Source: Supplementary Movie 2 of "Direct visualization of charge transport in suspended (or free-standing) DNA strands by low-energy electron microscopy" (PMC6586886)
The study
The authors image single-stranded DNA (single strands and bundles) stretched over holes in a lacey carbon film, using low-energy electrons, which are sensitive to structure and to local electric charge. No cells are involved. Thymine bases carry an osmium label (osmium tetroxide bipyridine).

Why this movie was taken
It follows one region of DNA fibers over time under continuous electron exposure. Each frame is a single-panel greyscale in-line hologram, an interference pattern rather than a direct picture, so interference fringes are expected. In this method, locally brighter parts of a fiber are read as positive charge and darker parts as negative charge. Small shifts of the electron source or sample move the magnified image. The related still was taken with 110 eV electrons at 400 pA. Recording was at standard video rate (25 frames per second); no clock or scale bar is printed in the frames shown.

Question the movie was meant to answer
Does the intensity along the DNA fibers change with time under the beam, and if so, where and how?

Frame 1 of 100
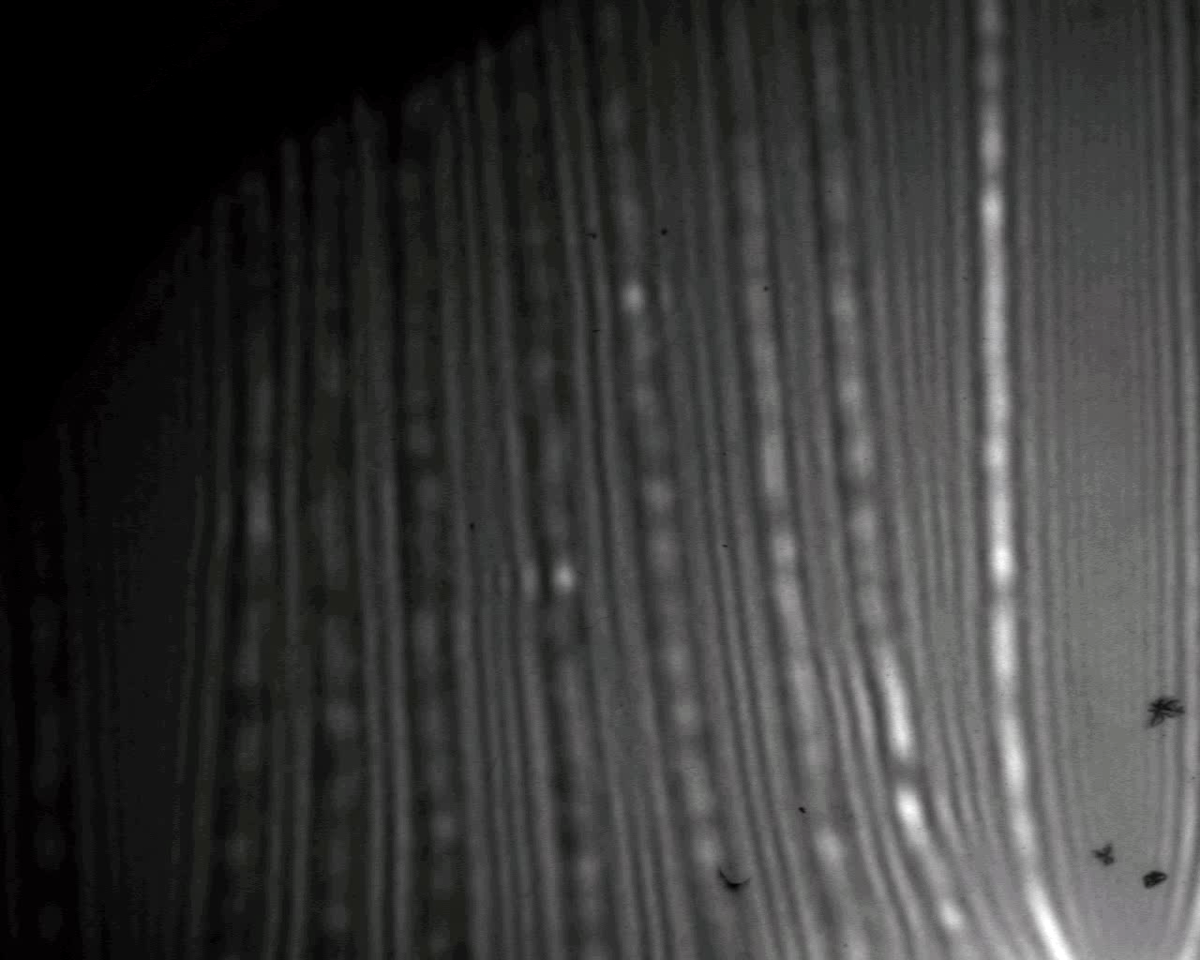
Single-stranded DNA molecules, alone or bundled, hang across a gap in the carbon film, probably pulled taut and aligned as the liquid drained, since the fibers run nearly parallel. Each strand is a sugar-phosphate chain whose phosphates carry negative charge in water, partly offset by counterions; here there is no water to screen charge, and osmium tags sit on the thymines. Slow electrons can attach to DNA or knock out secondary electrons, so each stretch can gain or lose charge, and poor conduction along a dry strand could keep that charge local. The experiment asks whether these charge patterns stay fixed under the beam.

At the start the fibers are already unevenly charged, on the method's reading. One thick fiber, probably a bundle, is bright along nearly its whole length, so it reads as net positive, but dimmer breaks already divide it into beads just before it curves. Its neighbour is beaded, with two strongly bright segments split by a short dark gap where the fibers begin to converge, suggesting positive stretches beside a less positive or negative one. Farther away, fainter strands alternate weakly, and two carry isolated bright spots. Thickness, bound ions or osmium clusters could also contribute to the beading, and the fine parallel lines flanking fibers are largely interference fringes, not extra strands. A single frame cannot show whether the beam created this pattern.

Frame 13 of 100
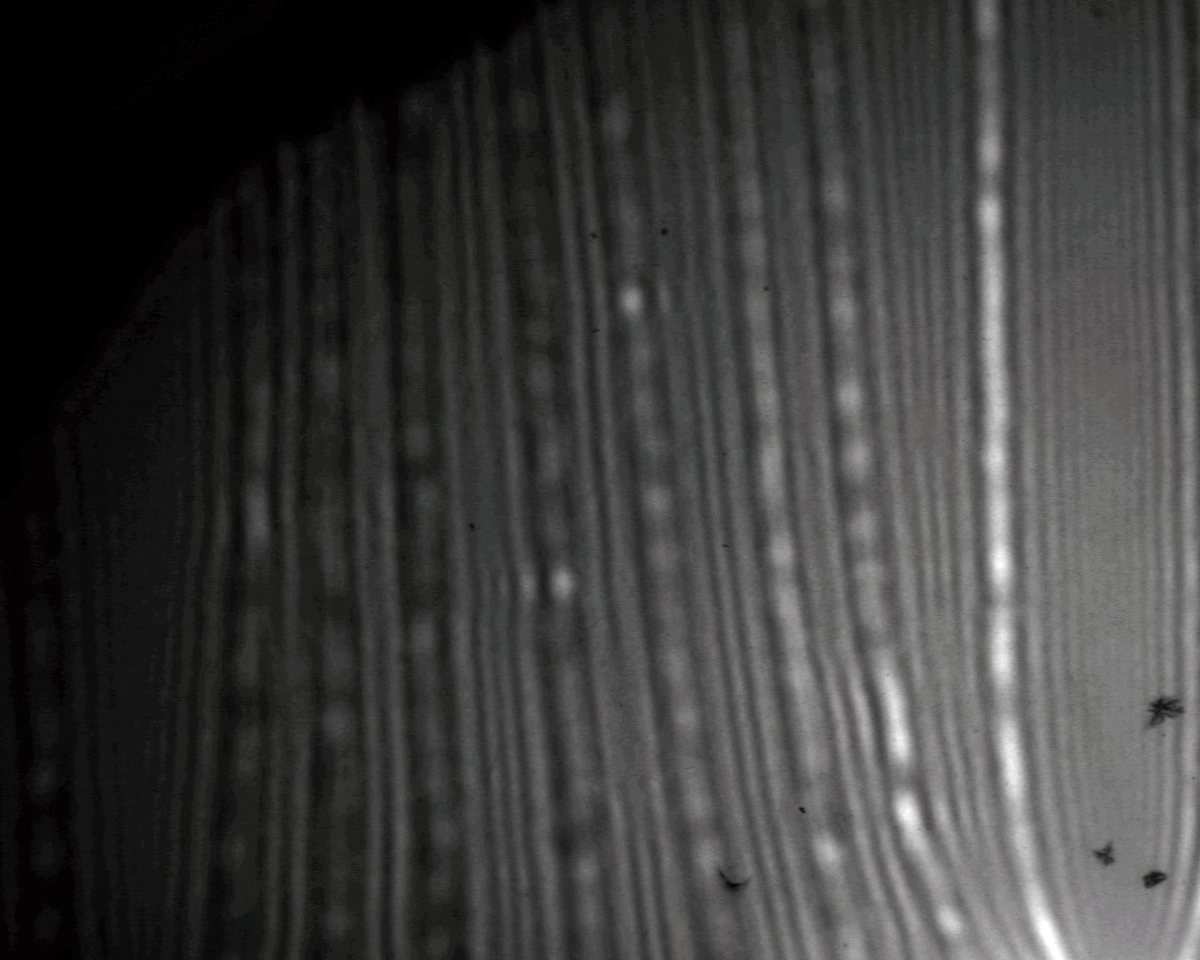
The DNA strands keep their strong charge features over this interval, but weaker sites already change. Around frame 10 a faint bead appears on the thick fiber's neighbour, among the weak beads leading into its upper bright segment, and brightens by about a tenth relative to its surroundings. At about the same time the dim gap beside the most distinct bead on the second fiber over partly fills, so that bead stands out less. Both changes last to the end of the interval, so by the method's reading both sites have become locally more positive, probably by losing electrons or by a small ion or base shift. The two bright segments, the dark gap between them and the two isolated spots stay on their strands. The slight common displacement of the fibers fits source or sample drift, not strand movement.

Electrons keep arriving throughout, so the constancy of the strong sites suggests either that gain and loss of charge balance there or that the charge is trapped in place, perhaps at osmium tags or bound ions. Fixed differences in mass or bundling would look equally stable, so this does not yet separate charge from structure. No bright feature is seen to move along a strand.

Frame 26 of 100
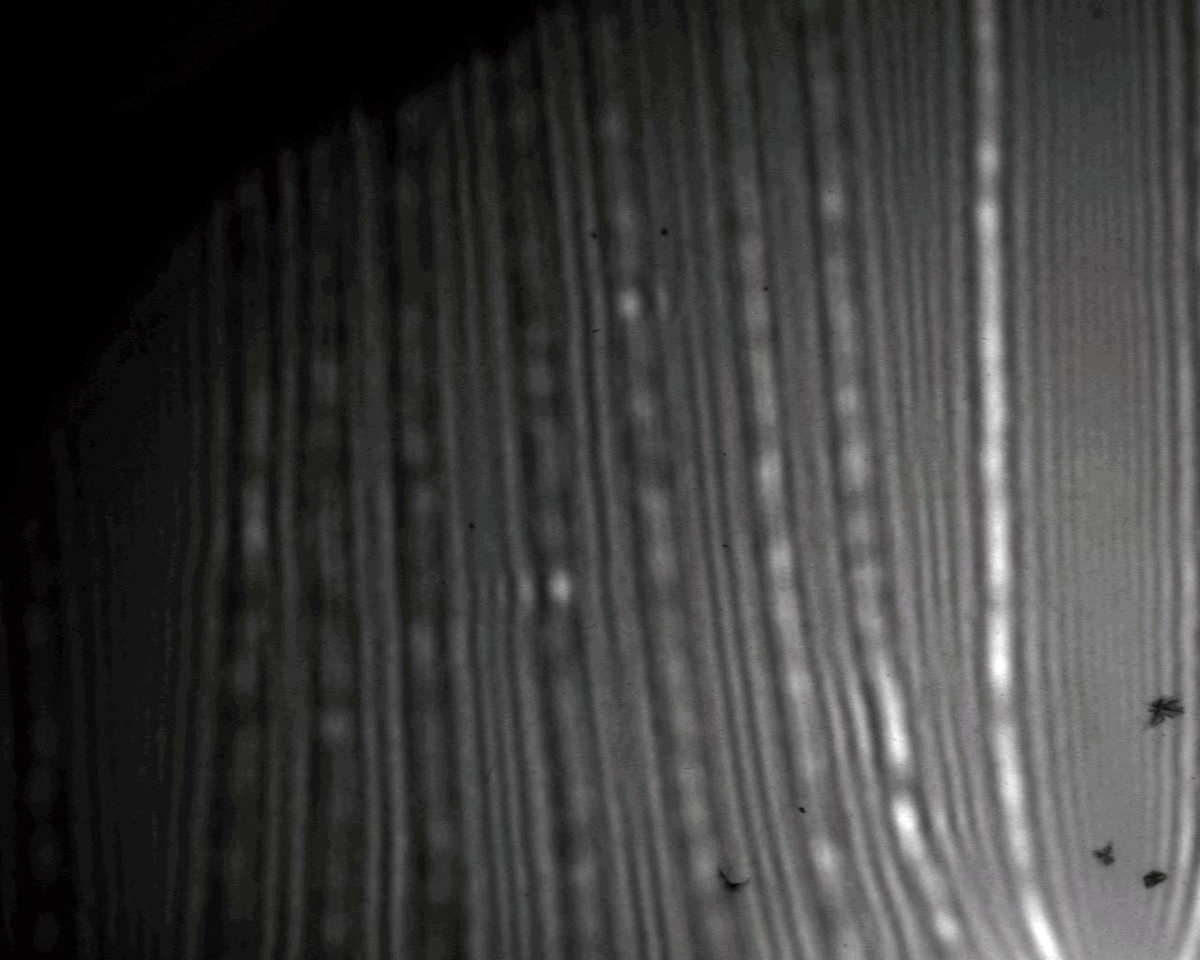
The thick DNA fiber now loses contrast at one of its strong sites. The bead nearest the place where it curves, clear until about frame 20, blurs into the stretch beside it on the carbon-edge side and ends about a tenth dimmer, while the next bead toward the curve brightens slightly. By the method's reading the first site has become less positive and the charge along that stretch more even, probably through electron capture or a shift of counterions, though a small rearrangement in the bundle would look the same.

Weaker beads also redistribute. On the thick fiber's neighbour, a bead near the carbon edge gradually brightens and stays bright. On the strand carrying the isolated spot nearest the carbon edge, the bead just beyond that spot fades while the next one sharpens. Meanwhile both isolated spots, the two bright segments and the dark gap between them move mainly with the common drift.

Because sites on the same fiber change in opposite directions, a shift in overall illumination is an unlikely cause. The earlier idea of trapped or balanced charge therefore fits some strong sites but not all of them. Nothing shows charge travelling from bead to bead.

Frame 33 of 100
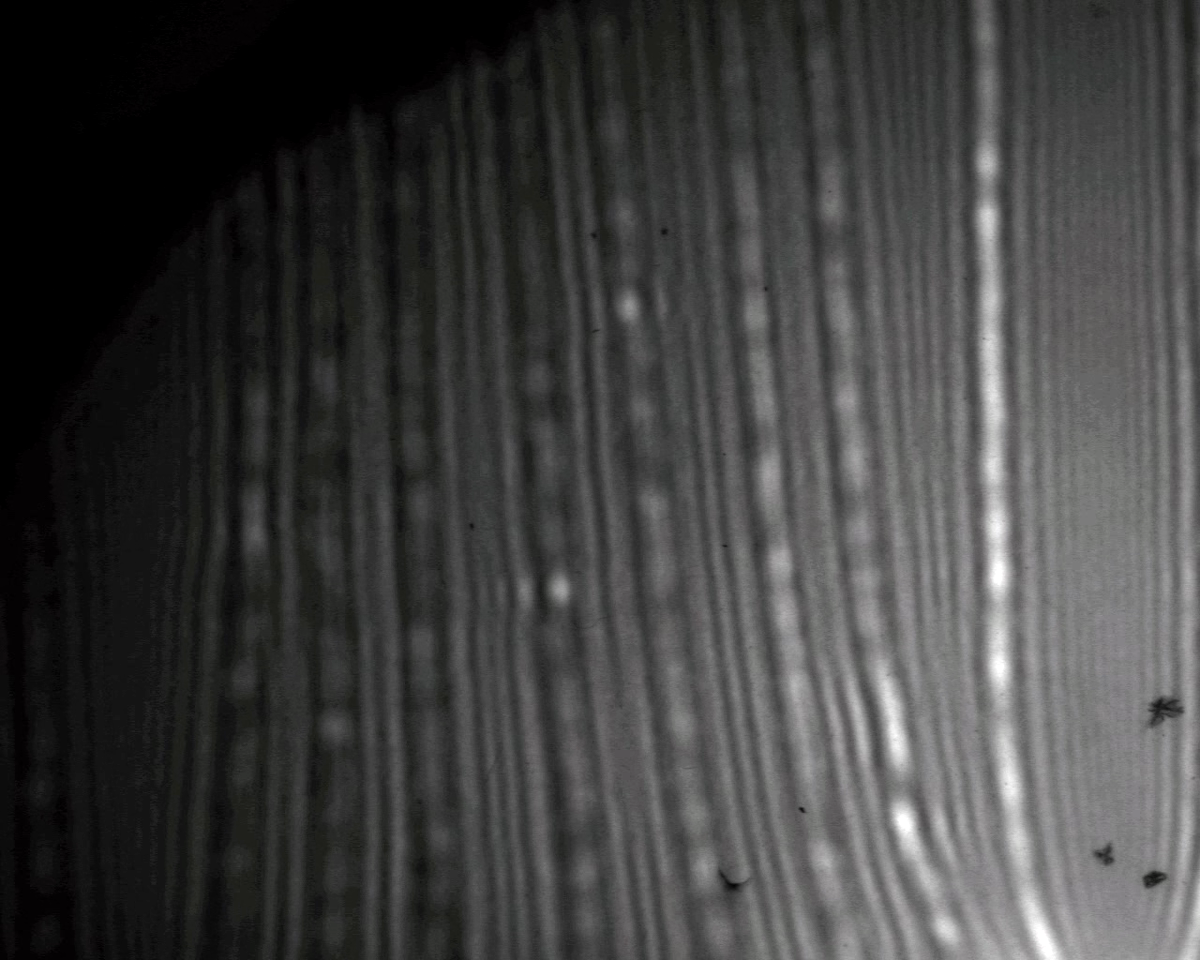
The thick DNA fiber becomes beaded again just before it curves. Its upper bead there, blurred into a smooth stretch at the start of the interval, separates over about four frames into a strong bead and a smaller new one on its carbon-edge side, and both hold to the end of the interval. The strong bead re-forms where a bead already sat at the start of the movie, so this is the return of an earlier state with an addition. The dip between the two beads reads as less positive than they are, probably because electrons are lost at the beads or captured between them; shifted counterions or a slight rearrangement within the bundle could produce the same pattern. The gaps farther along the fiber were present throughout.

On the second fiber over from the thick one, a weak bead toward the carbon edge sharpens between existing beads, while another near the convergence dims. Both isolated bright spots and the two bright segments with their dark gap persist, so the changes remain site-specific. A bright, positive-looking stretch is therefore not necessarily a stable one, which weakens any split between strong, fixed sites and weak, changing ones.

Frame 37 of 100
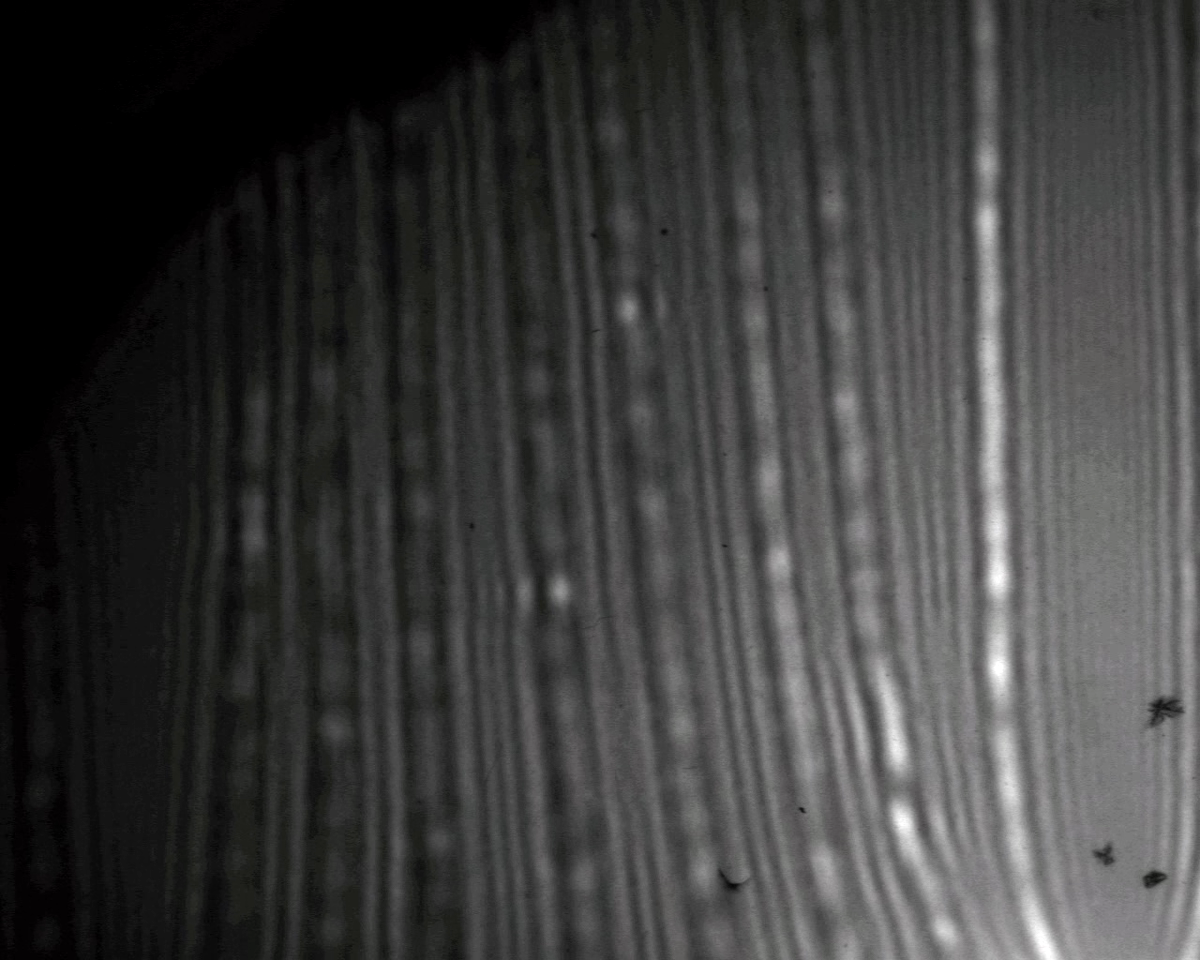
The DNA mostly holds the charge pattern it reached a few frames ago. The thick fiber keeps its separate bright beads in the same places just before it curves, and the dimmer gaps between them neither refill nor clearly widen. If the gaps mark captured electrons or displaced counterions, that arrangement has survived further exposure, but for only about 0.16 s at video rate. The weaker beads have taken several frames to change, so this does not tell a lasting state from a slow fluctuation, and a rearrangement within the bundle would fit equally well.

The neighbouring fiber's two bright segments, the dark gap between them and both isolated bright spots also persist. Weaker beads on the two fibers beside the thick one sharpen or soften slightly, and a faint bead on a thin strand farther away looks a little brighter, but these differences are close to the flicker between neighbouring frames. They do not establish new charging or movement of charge along the DNA.

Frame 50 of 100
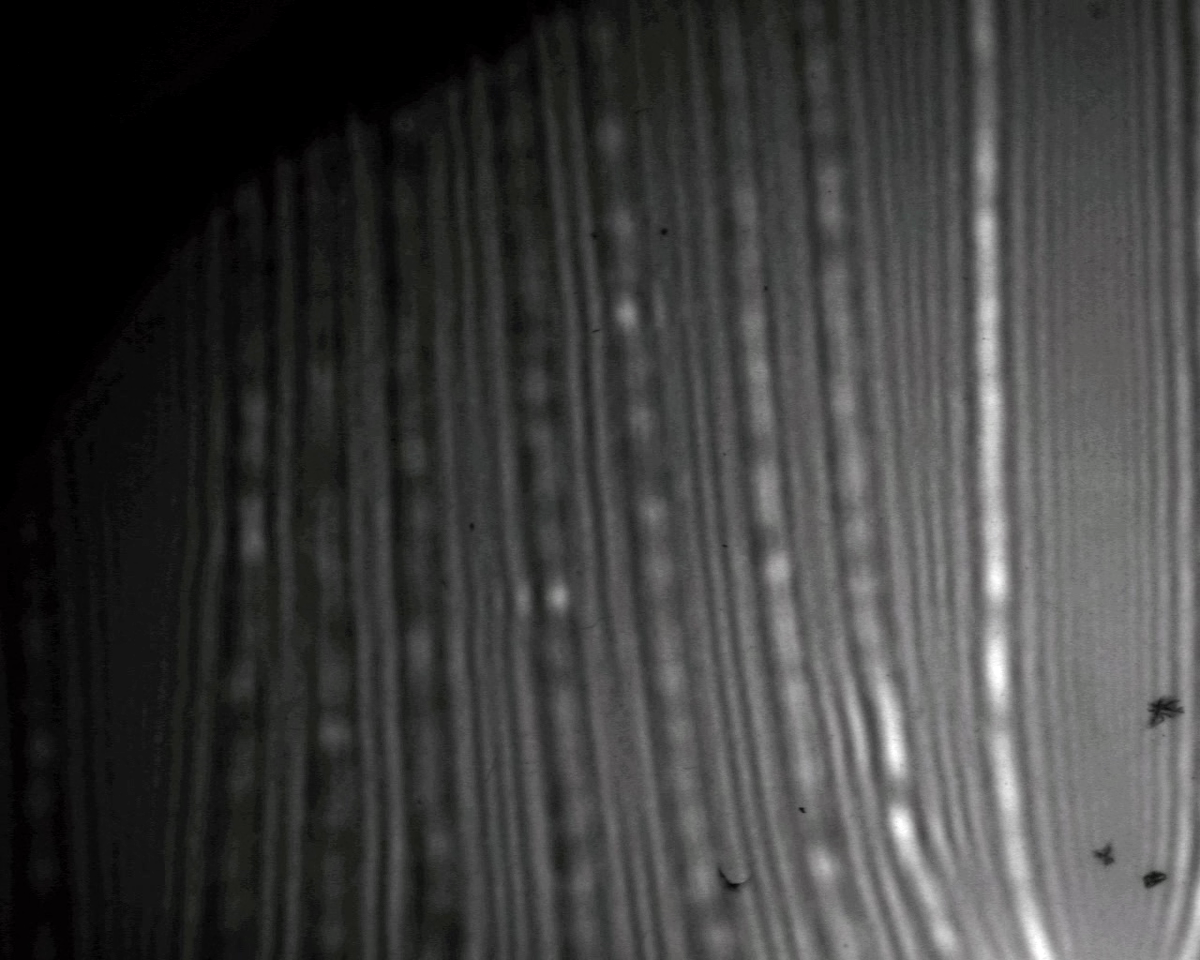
The thick DNA fiber gives up part of its recent change. Just before it curves, the smaller of the beads that had separated there merges back into the stretch around it by about the middle of the interval, while the strong bead beside it holds and the next one toward the curve broadens toward the carbon edge. The extra positive-looking site therefore lasted only about ten frames, which suggests a reversible gain and loss of charge, or an equally reversible ion or base shift, more than a durable rearrangement of the bundle.

Its neighbour keeps both bright segments and the dark gap, and both isolated spots stay on their strands. Their small side lobes fit interference around a compact source, perhaps trapped charge or an osmium cluster. On the second fiber over, the gap beside its most distinct bead deepens again. On the third, a bead well beyond the isolated spot holds at first, then fades into its surroundings late in the interval, while others sharpen and blur. Electrons may be captured at some of these sites and lost at others. Nothing spreads from bead to bead, so I see no long-range charge transport. The fibers also remain continuous and taut, so visible strand breakage is not needed to explain the fluctuations.

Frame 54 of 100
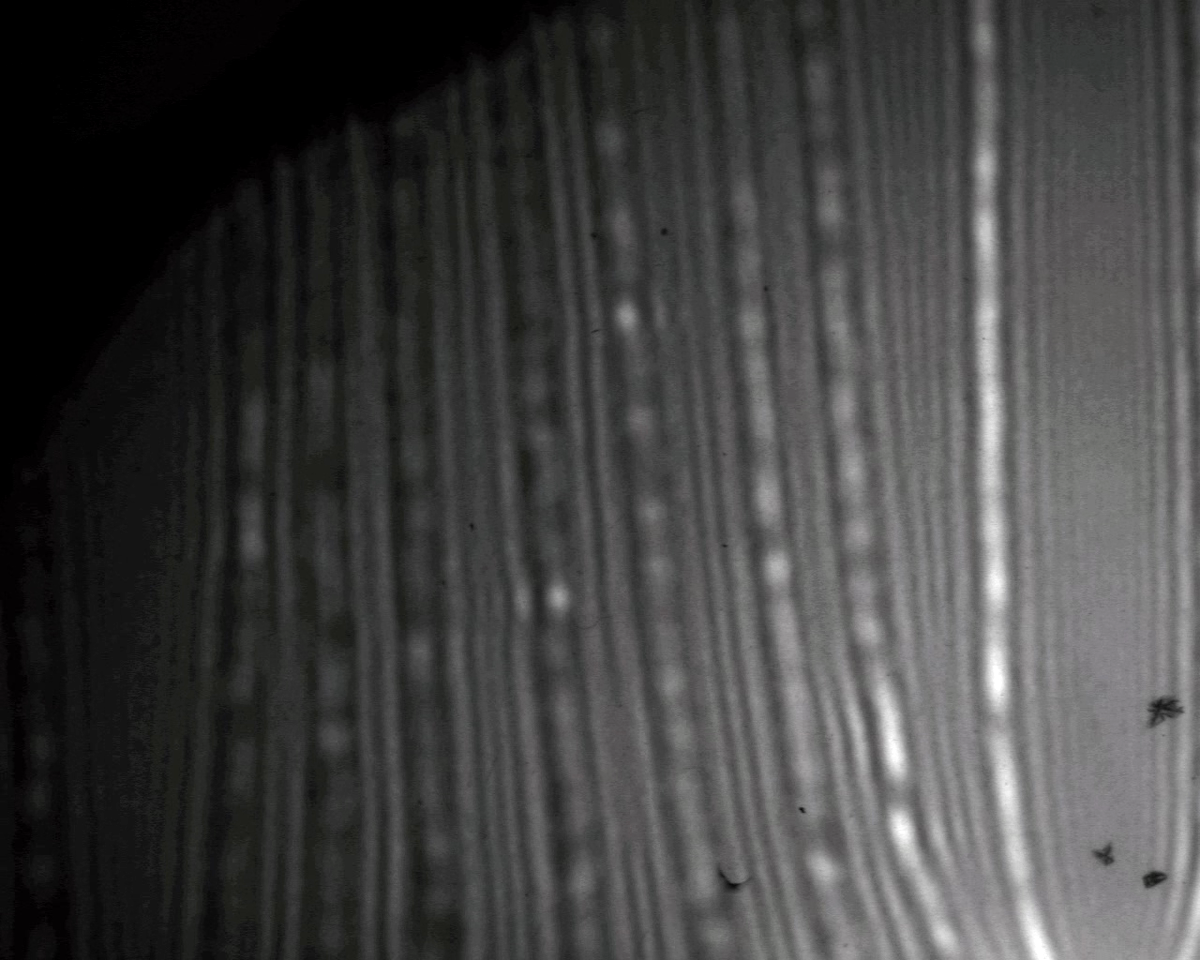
The DNA keeps its strong charge features while a weaker stretch beside one of them appears to reorganise. On the thick fiber's neighbour, the diffuse beads leading into the upper bright segment become more distinct, and the one closest to that segment looks compact and brighter by the end. By the method's reading, small regions there have become more positive relative to the gaps between them, perhaps as electrons are lost at some sites and captured at others. Local base or ion movement could do the same. The change is modest, so it is only a candidate switch until it lasts.

The adjoining bright segment and the dark gap beyond it do not change in step, giving no sign of charge passing between them. The thick fiber's main beads and both isolated spots also hold. Most faint beads on the farther strands brighten slightly, but the whole field does too, so stronger illumination is a likelier cause there than a gain of positive charge.

